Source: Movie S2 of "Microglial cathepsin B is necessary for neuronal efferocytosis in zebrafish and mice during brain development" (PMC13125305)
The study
The authors reduce or remove cathepsin B, a protease found in lysosomes, in zebrafish and mice, and test what it does in microglia, the brain's resident phagocytes, which engulf dying neurons during development.

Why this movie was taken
It shows a microglia in the optic tectum of a living, anaesthetised zebrafish larva, 10 days post fertilization, in which the cathepsin B gene ctsba is knocked down by CRISPRi in myeloid cells. Movie S1 is the matching control. Green is membrane-targeted GFP (mpeg1.1:GFP-CAAX), which labels microglia and other myeloid cells. Red is LysoTracker, a dye that marks acidified compartments. Single panel, spinning disk microscope, z-stacks taken every 4 min. The printed clock is HH:MM and runs from 00:00 to 00:56; the methods give a full session of 90 min. Scale bar 5 µm.

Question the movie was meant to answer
In a microglia with reduced cathepsin B, which phagocytic compartments are or become LysoTracker-positive over time, where in the cell, and how do the cell's shape and processes behave?

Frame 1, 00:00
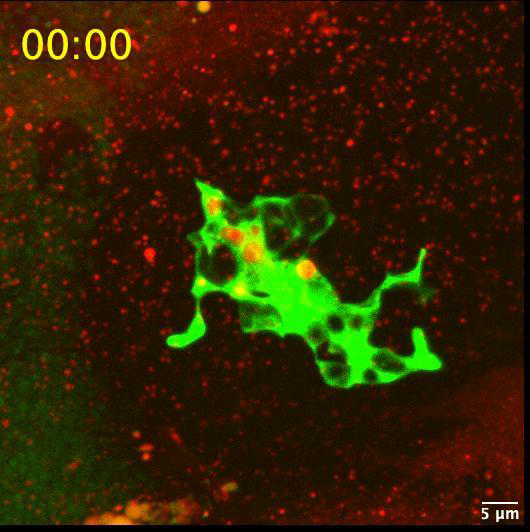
This microglia is packed with engulfed or partly enclosed material, and only some of its compartments are acidic. Microglia normally extend processes to dying neurons, wrap them in a phagocytic cup and seal them into a phagosome. The phagosome then acidifies through the proton pump and fuses with lysosomes, whose proteases, cathepsin B among them, digest the cargo. With ctsba knocked down, the movie tests how compartments progress through this sequence; LysoTracker reports acidity, not proteolysis.

GFP-CAAX outlines at least ten rounded, GFP-poor vacuoles, roughly 2 to 5 µm across. LysoTracker fills about half a dozen compartments, mostly clustered at one end of the cell and along one flank of the body. The largest vacuole beside that cluster lacks clear signal, as do the vacuoles crowding the opposite end. These could be young phagosomes, stalled ones, or compartments that have lost acidity; one frame cannot say. Thin membrane loops of about 5 µm bulge from one side and are probably cups or sheets around neighbouring cells, though they could be swollen vacuoles.

A few branches, some with blunt, thickened tips, reach into tissue where scattered LysoTracker puncta probably mark the acidic organelles of surrounding cells.

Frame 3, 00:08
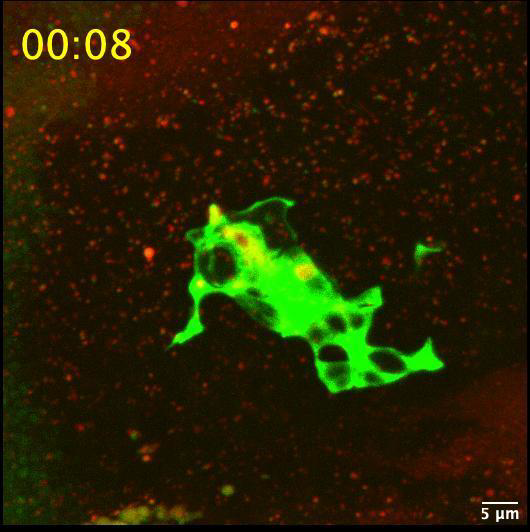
The microglia is remodelling its surface quickly while its acidic compartments stay where they were. The outer membrane loop collapses by 00:04, and by 00:08 only a thin arched sheet remains. That supports transient, probably actin-driven sheets or an unsealed cup over the swollen-vacuole reading, and no engulfment there is visible. The long branch thins, then shortens to a stump, leaving a GFP-positive piece near its former tip; this could be a severed fragment or a tip still joined by a thread too thin or out of plane to see. The spike beside the acidic cluster also pulls in, carrying its LysoTracker-positive compartment toward the body.

The largest vacuole and those at the opposite end remain without clear LysoTracker signal, so none visibly acidifies in 8 min. That interval is still too short to call them stalled. The cluster's LysoTracker signal weakens, but surrounding puncta dim too, so bleaching or a focus shift could explain it without loss of acidity.

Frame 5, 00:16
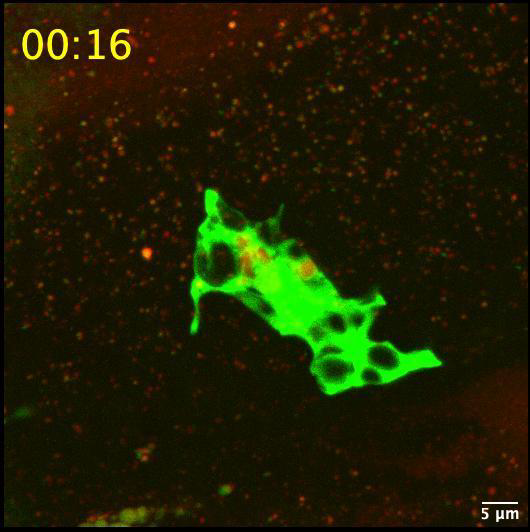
The microglia keeps reshaping its edge and some vacuoles, but its acidic compartments stay grouped in the same places. The arched sheet folds by 00:12 into a GFP-CAAX ring around a space of about 3 µm, then opens or collapses by 00:16 to a thin spike and faint remnants. This fits a brief, abortive cup; a small dark pocket left beside the flank's acidic compartment might be retained cargo, though sealing is not visible. The spike beside the cluster regrows as a blunt process without its LysoTracker-positive compartment, while the branch near the largest vacuole narrows and shortens. The detached-looking piece disappears, leaving its fate unresolved.

At the opposite end, one vacuole shrinks to a crescent as its neighbour enlarges, perhaps through fusion or fluid exchange, or by rotating through the focal plane. Neither becomes clearly LysoTracker-positive, nor does the largest vacuole. The flank compartment and several in the cluster remain distinctly labelled, arguing against widespread loss of acidity after the earlier dimming.

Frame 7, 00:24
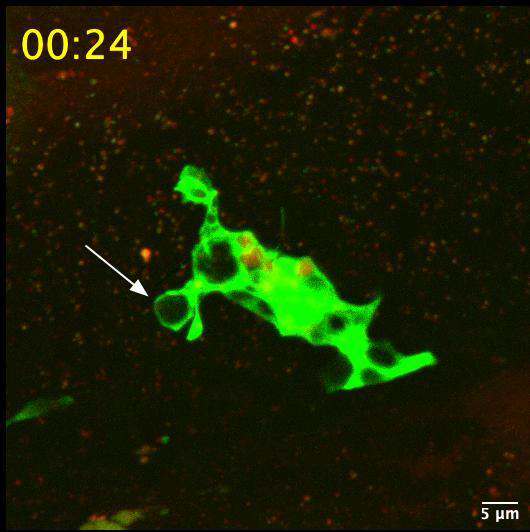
The microglia appears to be wrapping new cargo outside the body while its existing vacuoles change shape without acidifying. Between 00:20 and 00:24 a GFP-CAAX ring about 5 µm across, marked by the authors' arrow, forms at the base of the branch beside the largest vacuole. This is probably a phagocytic cup around a neuronal body, though sealing isn't resolved. Its lumen lacks LysoTracker, as expected before acidification, so it gives a compartment that can be followed from its start. The neighbouring process lengthens into a ruffled tip with small pockets on a narrow neck, showing that the knocked-down cell still explores vigorously.

The partition in the largest vacuole becomes a tongue, then a short spur. Because it was already an incomplete tongue at 00:00, a mobile membrane fold fits at least as well as phagosome fusion. The crescent and its neighbour at the opposite end become one space, whose outer rim then fades, so this was probably an opening cup, unless the rim left focus. Neither space acidifies clearly. Meanwhile, LysoTracker in the cluster consolidates into fewer, rounder compartments, and a dimmer labelled spot shows between the cluster and the cell body.

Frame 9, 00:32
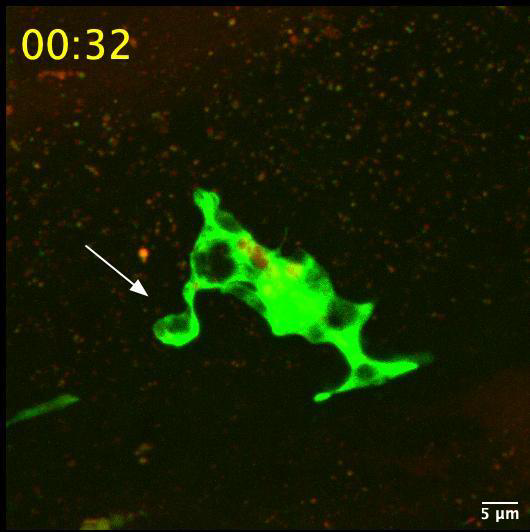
The microglia is reworking its capture site without visibly delivering new cargo to an acidic compartment. The marked ring narrows to an angular, apparently open pocket by 00:28. By 00:32 the branch has lengthened on a thin neck, and its tip curls into a thick-based cup around a space of about 3 µm. The ring was therefore probably unsealed, and the cell may be re-wrapping the same target or trying another. In healthy zebrafish microglia about 40% of cups are also aborted (PMC9674339), so losing one is not in itself a defect. The lumen still lacks clear LysoTracker signal, but a cup open to tissue would not be expected to acidify.

At the opposite end, two loops disappear, leaving bare concave edges, so they were probably open cups, although they could have left focus. A nearby space widens by 00:32 without acidifying; it could be a swelling vacuole or a gap between sheets. The tongue in the largest vacuole returns at 00:28 and then recedes, as a mobile fold would. LysoTracker stays in the cluster, and the flank compartment remains round and distinct, shifting about 1 µm toward the cluster by 00:32.

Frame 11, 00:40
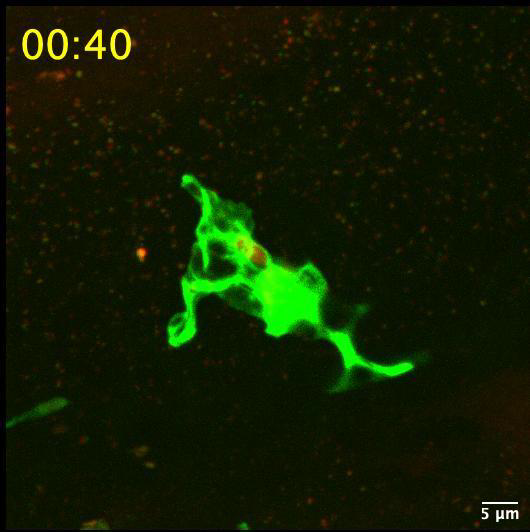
The microglia keeps making and dismantling cups while it loses LysoTracker signal from one acidic compartment. The cup at the branch beside the largest vacuole collapses by 00:36 to a bare, narrow tip, then curls by 00:40 into a smaller loop around a slit about 2 µm wide. Nothing visibly travels down the neck, so the 00:32 cup probably released its target, and the new LysoTracker-negative loop looks like another attempt.

At the opposite end, the widening space opens as its outer rim fades, and the small pocket at the arm's fork disappears. Both were more likely cups or sheet-bounded gaps than stalled phagosomes, although focal change could contribute. In the largest vacuole, a tongue reappears and becomes a bar partly dividing the space, again like a mobile fold.

The flank compartment's signal roughly halves by 00:36, smearing into a short streak, and drops further by 00:40 beside a newly outlined, unlabelled pocket. The cluster holds steady over the same minutes, so bleaching alone cannot explain this; the compartment may have deacidified, emptied or moved out of focus. Dimmer labelled spots persist between the cluster and the cell body.

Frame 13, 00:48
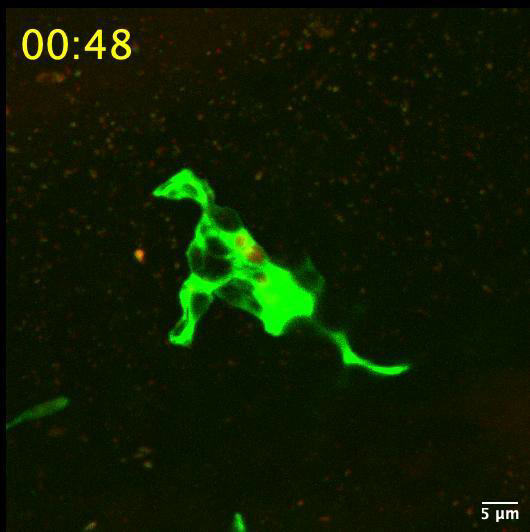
The microglia gains no clearly new acidic compartment, while its cup-forming branches remain active. A LysoTracker-positive compartment just over 1 µm wide stands out between the cluster and the cell body at 00:44 and 00:48. Label was already there: a spot has drifted about 2 µm through this region since about 00:24, and it becomes easy to see as the GFP over it thins. The cell is therefore keeping an existing compartment acidic rather than visibly maturing a phagosome into one.

The branch beside the largest vacuole keeps its tip loop, which narrows, while a second pocket of about 3 µm opens nearer the body. Because the tip loop remains, the new pocket is more likely another sheet or cup than cargo travelling inward. Above the cluster, the ruffled sheet smooths into a thin-walled, LysoTracker-negative space of about 4 µm as the adjoining process broadens into a folded tip.

The largest vacuole now looks like neighbouring lobes with an incomplete partition, still unacidified. The flank pocket fades without gaining LysoTracker. The opposite arm loses its side sheets and its neck to the body thins, suggesting retraction there.

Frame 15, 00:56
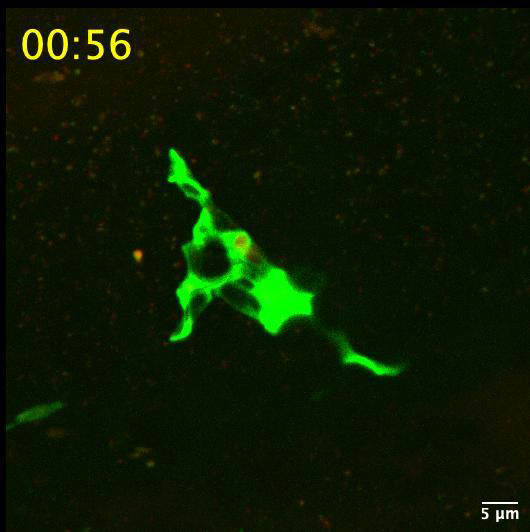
The microglia ends the recording still making and dropping cups, with its largest vacuole now one space that has not acidified. By 00:52 the ruffled process beside the cluster inflates a thin-walled cup of about 3 µm at its tip. By 00:56 the cup has collapsed and the process straightens into a spike; the thin-walled space at its base flattens, and the tip loop beside the largest vacuole closes to a bare hook. None visibly delivers cargo inward.

The vacuole's partition shrinks to a spur at 00:52 and is gone at 00:56, leaving a round lumen about 5 µm wide. Fusion is possible, but the partition has come and gone before. In the matching control, a cup that closed at about 00:32 gains LysoTracker by 00:48, so 56 min without label is long if this is a sealed phagosome. One cell per condition cannot assign that to cathepsin B loss.

The small compartment between cluster and body fades by 00:52. One cluster compartment stays bright while its neighbour dims faster than bleaching alone would explain, through focus or lost acidity. The opposite arm keeps only a faint, blurred link to the body.

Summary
Microglia clear dying neurons by wrapping them in phagocytic cups, sealing these into phagosomes and acidifying them as they mature into degradative compartments. At 00:00 this ctsba-knockdown microglia held many GFP-poor spaces, but LysoTracker marked only about half a dozen compartments, mostly clustered beside the largest vacuole. Through 00:16 the cell dropped a large membrane loop and shortened its branches. From 00:20 the branch beside the largest vacuole made a ring, a cup by 00:32 and a smaller loop by 00:40, ending as a bare hook at 00:56. No cargo visibly travelled inward. Between 00:16 and 00:40 the opposite arm lost nearly all its rounded spaces, and its neck then thinned. Some were probably open cups, though focus changes could contribute. A fold repeatedly divided the largest vacuole, which became one round space about 5 µm wide by 00:56 and never gained LysoTracker. The flank compartment lost its label between 00:32 and 00:44, while one cluster compartment stayed bright to the end.

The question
The movie answers this partly. LysoTracker-positive compartments stay mainly in the cluster beside the largest vacuole (00:00, 00:16, 00:32, 00:56), with a small one at the base of the neighbouring branch that dims but persists. No followed phagosome becomes positive; the compartment that stands out at 00:44 was labelled from about 00:24 under bright GFP and fades by 00:52. The largest vacuole's lumen stays at background throughout. Surrounding puncta dim steadily to about a fifth, so general dimming is probably bleaching or dye loss, but the flank compartment fades while the cluster holds, which needs focus change, movement or lost acidity. Processes remain active, cycling through cups (00:24–00:56), while the area of bright GFP roughly halves and the opposite arm thins. In control Movie S1, a cup closed at about 00:32 becomes positive from 00:48. Here no new cup is visibly sealed and kept, so acidification of fresh cargo was not tested, and attribution to cathepsin B needs more cells.

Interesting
First, the largest vacuole stays unlabelled beside acidic compartments for 56 min. It might fail to fuse with lysosomes or to retain protons, might not be sealed, or might be a gastrosome, the single compartment that phagosomes fuse with in zebrafish microglia (PMC13250125). The persistence is fairly secure, its cause is not. Imaging a lysosomal membrane marker, a ratiometric pH probe and labelled neurons would separate these.

Second, one branch repeatedly builds and loses cups. Healthy zebrafish microglia also abort about 40% of theirs (PMC9674339), so this need not be a defect; the cell could be releasing viable neurons, failing to seal, or limited by stored cargo. I am moderately confident of the cycling, but not of failed uptake. Faster volumetric imaging with actin and apoptotic-neuron reporters, scored against vacuole load in controls, would test this.

Third, the opposite arm empties of rounded spaces and becomes a thin process with only a faint, blurred link to the body. Cups may have opened, phagosomes moved away, or the arm may be severing. Confidence in the thinning is moderate, in severing low. Complete z-stacks, cargo tracking and photobleaching across the neck would distinguish them.

